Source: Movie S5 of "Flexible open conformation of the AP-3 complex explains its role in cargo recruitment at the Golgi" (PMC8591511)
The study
The authors purify full-length AP-3, a protein complex that sorts cargo into vesicles at the Golgi, from budding yeast. They examine its structure and test how lipids, the small GTPase Arf1 and cargo proteins affect its membrane binding.

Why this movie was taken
It is one of a series with different membrane compositions. There are no cells: the membrane is an artificial lipid bilayer on a polymer-coated surface, here made from a Golgi-mimicking lipid mix including 1 mol% PI4P, without added Arf1 or cargo. AP-3 (2 nM) carries GFP on its Apl6 subunit and is labelled with an anti-GFP nanobody bearing a far-red dye (Dy647 in the figure legend, Atto647 in the supplement). The single grey channel shows this dye, imaged by TIRF microscopy, which detects fluorescence close to the surface. The companion movie on plain DOPC membrane is described as a 15 s recording; this one was probably made the same way, but no clock is printed. Scale bar 5 µm.

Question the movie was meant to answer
Is labelled AP-3 signal seen on a membrane of this lipid composition, and if so, how does it appear and behave over time?

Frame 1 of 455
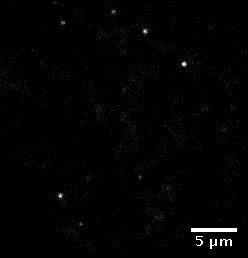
AP-3 is a four-subunit adapter (Apl5, Apl6, Apm3 and Aps3 in yeast) that, in cells, collects cargo such as alkaline phosphatase and the SNARE Vam3 at the Golgi and sends it directly to the vacuole, bypassing endosomes. Adapters of this family typically reach membranes through several weak contacts used together: phosphoinositides, GTP-bound Arf1 and sorting signals in cargo tails. Here only the lipids are offered, in a Golgi-like bilayer with 1 mol% PI4P, so the experiment asks whether lipid contacts alone can hold AP-3, and for how long.

At the start, AP-3 occupies the membrane only sparsely. Four or five clear spots and a few dimmer ones are scattered over a field about 27 µm wide, each near the size of a single point emitter, and no continuous layer or large assembly is visible. The brighter spots may carry more than one dye or complex, or may simply have stayed still throughout the exposure; the dim ones may be moving or only briefly present. The faint haze is too close to background to interpret. One frame cannot separate lipid-bound AP-3 from complexes stuck to surface defects or from stray nanobody; lateral movement and dwell time should help.

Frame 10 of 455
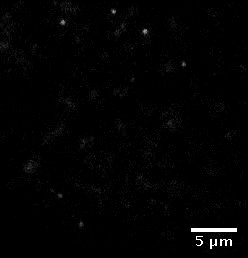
AP-3 shows no sign of building up on the PI4P membrane, and the clear spots do not behave like complexes riding on fluid lipids. If this recording also lasts about 15 s, some 0.3 s has passed, long enough for a freely diffusing lipid-bound protein to move roughly a micrometre. Yet the five main spots hold their positions, so they are immobilised. Defects in the bilayer, the polymer or adsorbed nanobody could do this. Stillness alone does not rule out genuine binding, though: in the companion movie with Arf1, where AP-3 is recruited in large numbers, most of it also stays put.

Two of the spots lose much of their brightness almost at once, and one of these nearly vanishes before recovering in place. A dim spot near the lower one also flickers at a fixed site, so dye blinking, perhaps with some bleaching, explains this better than unbinding and rebinding; the first note's suggestion that dim spots may be moving does not fit this one. The dim lower-central spot drops out after four frames and is only a trace at the end, through release, bleaching or a dark state.

Faint micrometre-wide patches change place from frame to frame, possibly labelled molecules passing near the surface without lasting capture.

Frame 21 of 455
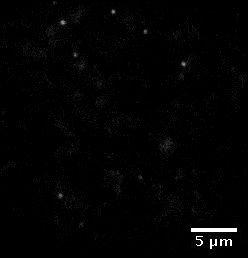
AP-3 still does not build up on the PI4P bilayer: one new spot stays, another comes and goes, and most of the original spots keep their places. The new one, below the upper-left spot, is present within two frames of the last view and stays put for about 0.3 s at the assumed frame rate. Either a labelled molecule landed and was held at once, or a molecule already there left a dark state; one appearance cannot decide. A dim central spot flickers at a fixed site and is dark by the end.

The established spots keep fluctuating. One fades out and returns in the same place twice, which supports blinking. The upper-left spot flares briefly, then dims again, perhaps because a second labelled molecule briefly shared its site.

The faint patches, up to about 2 µm wide, never persist. A protein sliding on lipids at about 1 µm²/s would blur far less in 33 ms, so they more probably report molecules moving in solution than bound AP-3.

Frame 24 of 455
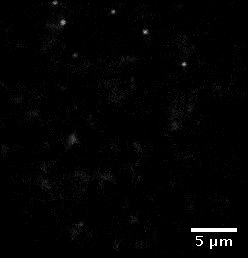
AP-3 still does not accumulate on the PI4P bilayer, and over about 0.1 s (if the recording lasts 15 s) one of the original held complexes goes dark. The lower-left spot weakens over two frames and is missing in the third. Because it dims before disappearing, bleaching or a dark state is at least as likely as release, and only its staying dark would rule out blinking.

The other five clear spots keep their places while their signals change independently: the one at the upper edge and the one right of top centre brighten, while the newcomer below the upper-left spot fades. Unsynchronised changes point to individual dyes or small shifts at each site rather than a drift in focus or illumination.

A compact patch about 1 µm across appears left of centre in the last frame. It lies roughly 6 µm from the lost spot, too far for that molecule to have slid along lipids in one frame, so it is probably another molecule passing or briefly touching the surface.

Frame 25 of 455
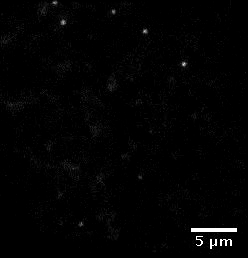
AP-3 still gains no lasting foothold on the PI4P bilayer over this single frame, about 33 ms if the recording lasts 15 s. The compact patch left of centre is gone, leaving no point-like spot at its site, which supports the earlier reading of a labelled molecule passing or briefly touching the surface. Bleaching in that one frame is possible, but nothing favours it.

The newcomer below the upper-left spot, already fading, has gone dark. Whether it left, bleached or blinked depends on whether its site lights up again. Five clear spots across the upper half stay fixed, as immobilised complexes or adsorbed nanobody would.

Dim, compact signals are visible near the centre and at the lower left. A very faint one lies close to the lost lower-left site, so that molecule may have been in a dark state rather than released, though the signal is too weak to be sure.

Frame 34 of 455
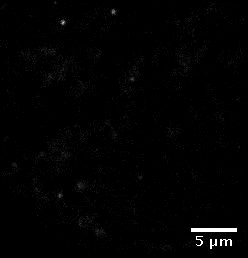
AP-3 signal on the PI4P bilayer thins out over about 0.3 s (if the recording lasts 15 s), as held complexes go dark one by one and little replaces them. The spot right of top centre goes from clear to absent within two frames and stays dark. The one at the right keeps its place until the last frame, then vanishes in one step. The spot at the upper edge fades to a trace. Because two neighbours stay bright and fixed, loss of focus is unlikely. Abrupt losses suit one or very few dyes bleaching, blinking or leaving with their complex, and these frames cannot separate those routes.

At the lost lower-left site, the faint signal strengthens and persists, favouring a dark state over release there. A lower-central spot brightens for a few frames, then dims in place. Just above centre, a weak signal recurs at one site, probably a captured or blinking molecule. None visibly slides along the membrane.

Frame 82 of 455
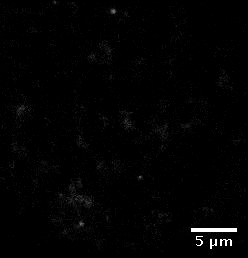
AP-3 signal turns over at a few fixed sites on the PI4P bilayer without accumulating, over about 1.6 s if the recording lasts 15 s. The upper-left complex stays bright for a little over half the interval, then drops out within one frame and is not seen again. The dim one above centre disappears at about the same time. Bleaching, release or a long dark state could explain either loss.

Two complexes at the lower left behave differently. The original lower-left one goes dark about 0.25 s into the interval, stays off for roughly 1.1 s, then flashes at the same point and is a trace at the end. Its dim neighbour, about 3.8 µm away, grows clearer and remains, apart from two gaps of about 0.1 s. Blinking explains such returns better than repeated independent landings, although a sticky site could recapture molecules. The dim lower-central complex persists and ends slightly brighter.

Together with the top-centre spot, these hold position throughout, whereas a lipid-bound protein diffusing at about 1 µm²/s would typically move 2–3 µm. They are therefore immobilised, whether as bound complexes or as adsorbed nanobody. The diffuse patches still come and go, consistent with passing molecules.

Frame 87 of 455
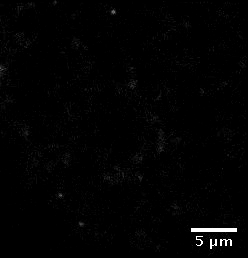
The original lower-left complex, AP-3 or free nanobody, lights up again on the PI4P bilayer while another fades, so the visible held population turns over without growing. About 3.8 µm above and to the left of the steady lower-left neighbour, a trace of signal already lies within a diffuse patch at the start. It becomes a clear spot within two frames, then stays in place to the end, about 0.1 s if the recording lasts 15 s, and is weaker in the last frame. This is the same point that held a bright complex at the start of the movie, so a dye leaving a dark state explains it better than a new landing, although a sticky site could catch a second molecule. The lower-central complex dims within one frame and remains as a trace, so it was probably not released.

A compact signal right of centre lasts one frame, and a broader one lies about 1.7 µm away in the next. If they are one molecule, it moved too fast for typical lipid-bound diffusion, so a brief touch, or two separate molecules, is likelier. The top-centre complex and the lower-left neighbour remain fixed.

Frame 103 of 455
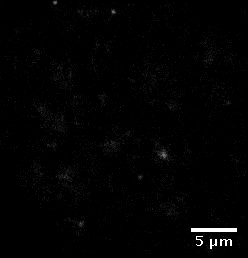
The PI4P bilayer still gathers no AP-3. Over about 0.5 s (if the recording lasts 15 s), labelled complexes or free nanobody only switch on and off at sites already known. The relit lower-left complex is still clear early on, weakens, then is lost within about 0.2 s. Counting its start in the last interval it was clear for about 0.3 s, so this may be a short on-period of one blinking dye, though bleaching or release would look the same.

Its lower-left neighbour dims to a trace once and brightens again in the same place. The complex at the upper edge, mostly dim until now, is clear again in the last frame, and the lower-central one fluctuates without moving. Repeated recovery at fixed points again favours blinking over fresh landings, though sticky sites could recapture molecules.

A bright, roughly 1 µm patch with a diffuse halo appears right of centre only in the last frame. It is probably a labelled molecule or small cluster near the surface; whether it stays will test capture.

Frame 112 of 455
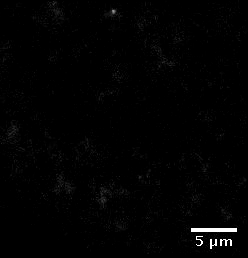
The PI4P bilayer still does not retain AP-3. The bright patch right of centre is already gone in the next frame (about 33 ms if the recording lasts 15 s) and leaves no fixed spot, so the labelled molecule or cluster probably only passed or briefly touched the surface.

The last complex still clear at the lower left goes dark: it dims, brightens again in place, then drops out within one frame and is missing from the last three. It has recovered before, so blinking remains possible, with bleaching or release equally so. The one at the upper edge fades to almost nothing by mid-interval but flashes back for a frame before dimming, which fits blinking. The top-centre complex stays bright and the lower-central one flickers weakly, arguing against focus loss.

At the left, weak compact signals appear in four successive frames. The first step, about 1.8 µm, is too fast for a molecule sliding on lipids; the next two, 0.3 and 0.5 µm, would suit one. This is the first hint of lateral motion, but the signals are broad and gone after about 0.1 s, so separate passing molecules explain them equally well.

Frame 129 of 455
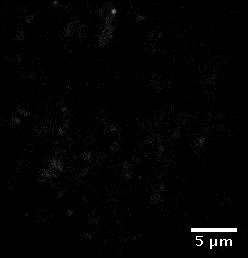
The PI4P bilayer still gives AP-3 no lasting, growing foothold. Over about 0.6 s (if the recording lasts 15 s), labelled complexes or free nanobody mainly flicker at known sites. The upper-edge complex, dim at the start, is briefly clear, drops to a trace and ends dim in the same place, so its earlier loss was probably a dark state, unless a sticky site recaptured another molecule. The lower-central complex brightens through mid-interval and then falls to a trace without moving, while the top-centre one stays bright.

Two labelled molecules touch the surface briefly as bright, compact spots. One, at the lower right, lasts a single frame. At the lower left, the original fixed site flashes for one frame; in the next two, a brighter spot lies about 0.75 µm away, and then it too is gone. A single molecule could have slid that far on lipids, but two spots in neighbouring places cannot show it, and a separate touch is as likely. The signals at the left do not continue as a track. Diffuse patches, including a 3 µm streak beside the fixed top-centre complex, still fit molecules passing in solution.

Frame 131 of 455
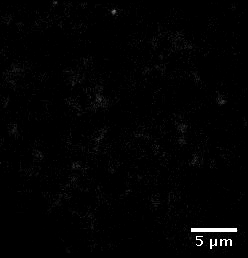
The PI4P bilayer keeps the same few fixed complexes, and no AP-3 or free nanobody is clearly captured in these two frames (about 0.07 s if the recording lasts 15 s). The top-centre complex stays bright and the upper-edge one stays dim, both in place. The lower-central one brightens for one frame, then falls back to almost nothing at the same point, which again suits blinking of a held dye.

The diffuse signal behaves quite differently. The streak beside the top-centre complex and the broad patch at the lower left are gone by the next frame, and new patches appear elsewhere. Such complete turnover within about 33 ms is too fast for lipid-bound diffusion but plausible for molecules moving in solution, where a complex of AP-3's size could travel roughly 2 µm per frame. A compact patch at the right appears only in the last frame, so whether it is held remains untested.

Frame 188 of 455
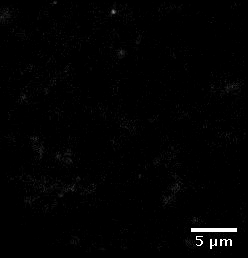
The PI4P bilayer still captures no growing population of AP-3: over about 1.9 s (if the recording lasts 15 s), point-like signal recurs mainly at three known sites, and none moves. The top-centre complex stays bright throughout. A lipid-bound protein free to diffuse would typically wander 2–3 µm in this time, so this one is immobilised. That could mean nanobody or AP-3 stuck to a defect, but in the companion movie with Arf1 most recruited AP-3 also holds still, so the long hold does not decide. The upper-edge complex remains dim, with its signal at times almost lost.

The lower-central complex briefly reaches about three times its usual strength, for roughly 0.1 s, then falls back, flickers weakly and ends as a trace at the same site. Blinking of one dye would return to one level, so a second dye or molecule may have shared the site for that moment.

The compact patch at the right was not held: its site is empty about 0.3 s later. A bright spot near the bottom lasts one frame, another brief touch. A similar, weaker signal now lies about 4.5 µm below the top-centre complex, too new to judge. The diffuse patches change place between views without building up, as expected if weak lipid contacts alone rarely retain AP-3 at 2 nM.

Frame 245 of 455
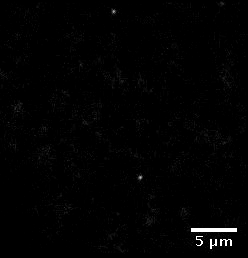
The PI4P bilayer now shows steady signal from only two fixed complexes, AP-3 or free nanobody, and over about 1.9 s (if the recording lasts 15 s) no further one is seen to be held. The lower-central complex brightens, almost vanishes, then returns at the same point and stays clear for the last 1.2 s or so, its most sustained signal yet. It also settles at roughly three times its usual earlier strength, while the top-centre complex keeps a constant level, so illumination did not change. A single dye leaving dark states would come back at its old brightness. A second labelled molecule caught at this site, or a complex that moved closer to the surface, therefore fits better, with blinking added on top.

The upper-edge complex weakens to a trace early on and is not seen afterwards; it has recovered before, so release is not established. The top-centre one has now been visible at one point for roughly 8 s, so it is either unusually photostable or carries several dyes.

The compact signal below it flashes once more about 0.1 s later and is then gone, and another at the right is equally short-lived, so neither shows lasting capture.

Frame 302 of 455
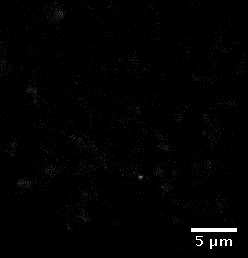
The PI4P bilayer is left with a single clearly visible held complex, AP-3 or free nanobody, as the longest-held one goes dark over about 1.9 s (if the recording lasts 15 s). The top-centre complex stays clear and fixed until about 9.2 s, then drops from full strength to nothing within one frame and does not return. With a constant level and a single step, the earlier suggestion of several dyes loses support. Each AP-3 has one Apl6, so a lone complex should carry one nanobody, and one long-lived fluorophore bleaching is plausible. Release or a long dark state remains possible.

The original lower-left site lights up once more for about 0.2 s, at exactly its old point, then goes dark again. After seconds of almost no signal there, either a long-lived dark state or a sticky place that recaptures molecules could explain this.

The lower-central complex is visible in every view at the same point, somewhat weaker than at the start, so loss of focus is unlikely. A dim point near the centre shows in only one view. Diffuse patches keep changing place without leaving held spots, so labelled molecules still seem to reach the surface region but are not captured.

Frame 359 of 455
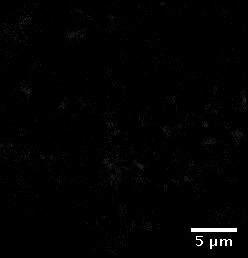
The PI4P bilayer now shows no clearly held complex, as the last fixed one, AP-3 or free nanobody, goes dark near the end of these 1.9 s (if the recording lasts 15 s). The lower-central complex first brightens in place, peaks around mid-interval, then weakens and is missing from the final view, about 0.3 s after it was last seen. It has returned from dark states repeatedly, so blinking is as likely as bleaching or release. A faint, elongated patch lies about 1.2 µm above its site, but it resembles the other diffuse patches and cannot be linked to the lost molecule.

The top-centre complex has stayed dark in every view for over 2 s, which favours bleaching or release over a brief dark state. Diffuse patches still come and go, so labelled molecules probably remain in solution near the membrane, yet none is seen to be held. With no fixed spot left, a focus change can no longer be checked directly.

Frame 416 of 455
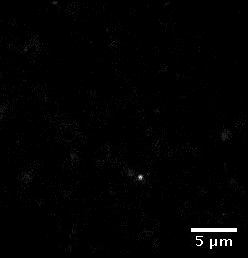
The PI4P bilayer again shows one bright held complex, AP-3 or free nanobody, because the lower-central one lights up at exactly its old site over about 1.9 s (if the recording lasts 15 s). It returns within about 0.3 s of going dark, falls to roughly a third of its strength for some 0.3 s near mid-interval, then recovers and fluctuates strongly in place. This favours a dark state over bleaching or release for its recent loss, although a sticky site could have caught another molecule. Its sharp return also makes a lasting loss of focus unlikely.

The upper-edge site also shows a dim, flickering signal again after seconds near darkness, so either its dye had been in a long dark state or the site has taken up another molecule.

The top-centre site is still empty after more than 4 s, so bleaching or release there becomes more likely. A compact signal about 8 µm to the left of the held complex shows in only one frame, and a bright point near the centre-left is sharp for one frame late in the interval, both probably brief touches. Diffuse patches keep changing place without accumulating, so weak lipid contacts alone still appear unable to retain AP-3 at 2 nM.

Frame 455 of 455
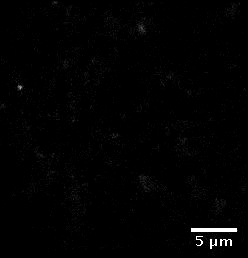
The PI4P bilayer ends as it began, with sparse AP-3 signal and no bound population building up. The lower-central complex, AP-3 or free nanobody, stays at one point for about 1.2 s (if the recording lasts 15 s), fluctuating and mostly weaker later, then falls within two frames to a faint trace just before the end. Its earlier returns make another dark state plausible, with bleaching or release also possible. A diffuse patch about 0.9 µm away is probably a different molecule in solution.

The upper-edge site, thought lost earlier, is dim but recurrent and twice becomes clear for a few frames at its old point, which again suits blinking or repeated capture at one sticky place.

A point-like spot appears at the far left only in the last frame, some 16 µm from the fading complex, so that molecule cannot have slid there. Its sharpness argues against defocus, but whether it is captured cannot be tested.

Overall, long holds occur at fixed sites and no convincing lateral track appears. This suggests that this lipid mix with 1 mol% PI4P recruits 2 nM AP-3 poorly without Arf1 or cargo.

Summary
In cells, AP-3 is thought to be recruited to Golgi membranes by several weak contacts working together. This bilayer offered only lipids, including PI4P, and AP-3 did not build up on it. Times assume a 15 s recording. At the start, four or five clear complexes, either AP-3 or free nanobody, were held at fixed points, with dimmer ones nearby. Five were clear at about 0.8 s, one plus faint others at 3.7 s, and two at 8 s. The top-centre complex held one position at constant brightness for about 9.2 s, then went dark in a single step. The lower-central one repeatedly vanished and returned at its site, became about three times brighter after some 7 s, and had faded to a trace at the end. The original lower-left and upper-edge sites also lit up again after seconds near darkness. Bright point-like touches elsewhere lasted one or two frames, including one in the last frame. Diffuse patches changed place from frame to frame throughout, as expected of molecules moving in solution. No convincing lateral track appeared. The fall in held signal could come from bleaching, dark states or release.

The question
Yes, labelled signal is seen, but sparsely: about ten fixed sites in all, which fluctuate and mostly go dark, over faint patches that do not persist. It neither accumulates nor clearly slides along the membrane; away from the fixed sites, no clear point-like signal stays trackable for more than two frames. Frames 1 and 25 show the early spots, frames 112 and 245 show their decline, and frame 455 shows the sparse end state. The companion movies frame the answer. Plain DOPC is also sparse, with a few fixed, flickering spots, whereas the same lipid mix with Arf1 carries more than ten times as many held spots per area. Lipids with 1 mol% PI4P alone therefore recruit little AP-3. This agrees with a commentary on the study, which says PI4P acts with Arf1-GTP to stimulate AP-3 binding to liposomes (PMC8801477). The movie cannot separate a few lipid-bound complexes from ones caught on defects or from stray nanobody, and weak or very brief binding is not excluded.

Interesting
Stillness does not prove sticking to a defect. With Arf1, about three quarters of AP-3 spots are still matched at the same point 3 s later, although Vam3 in the same lipid mix visibly wanders. I am confident of the stillness; why AP-3 barely moves is open. Nanobody-only and bleached-bilayer recovery controls would test for stray label and membrane defects.

Held signal falls while few new long holds appear. Complexes may have been captured before recording and then bleached, or they may be leaving. The number of held spots falls by only about a quarter with Arf1, which hints that bleaching is not the whole cause here, but illumination and fresh arrivals may differ. Spacing out exposures would test this.

The same sites light up repeatedly. Blinking is likely, but the lower-central site's threefold rise suits a second molecule at one sticky point, or a complex moving closer to the surface. Imaging GFP with the dye would help, because a dark dye with GFP still present means the complex stayed.

Diffuse patches rarely become held spots. At 2 nM, roughly a hundred complexes could lie within 0.1 µm of the surface across this field, so scarce molecules probably do not explain scarce capture. I am moderately sure they are in solution, but touches shorter than a frame could be hidden. Faster imaging or surface correlation spectroscopy, with and without PI4P or Arf1-GTP, would test this.

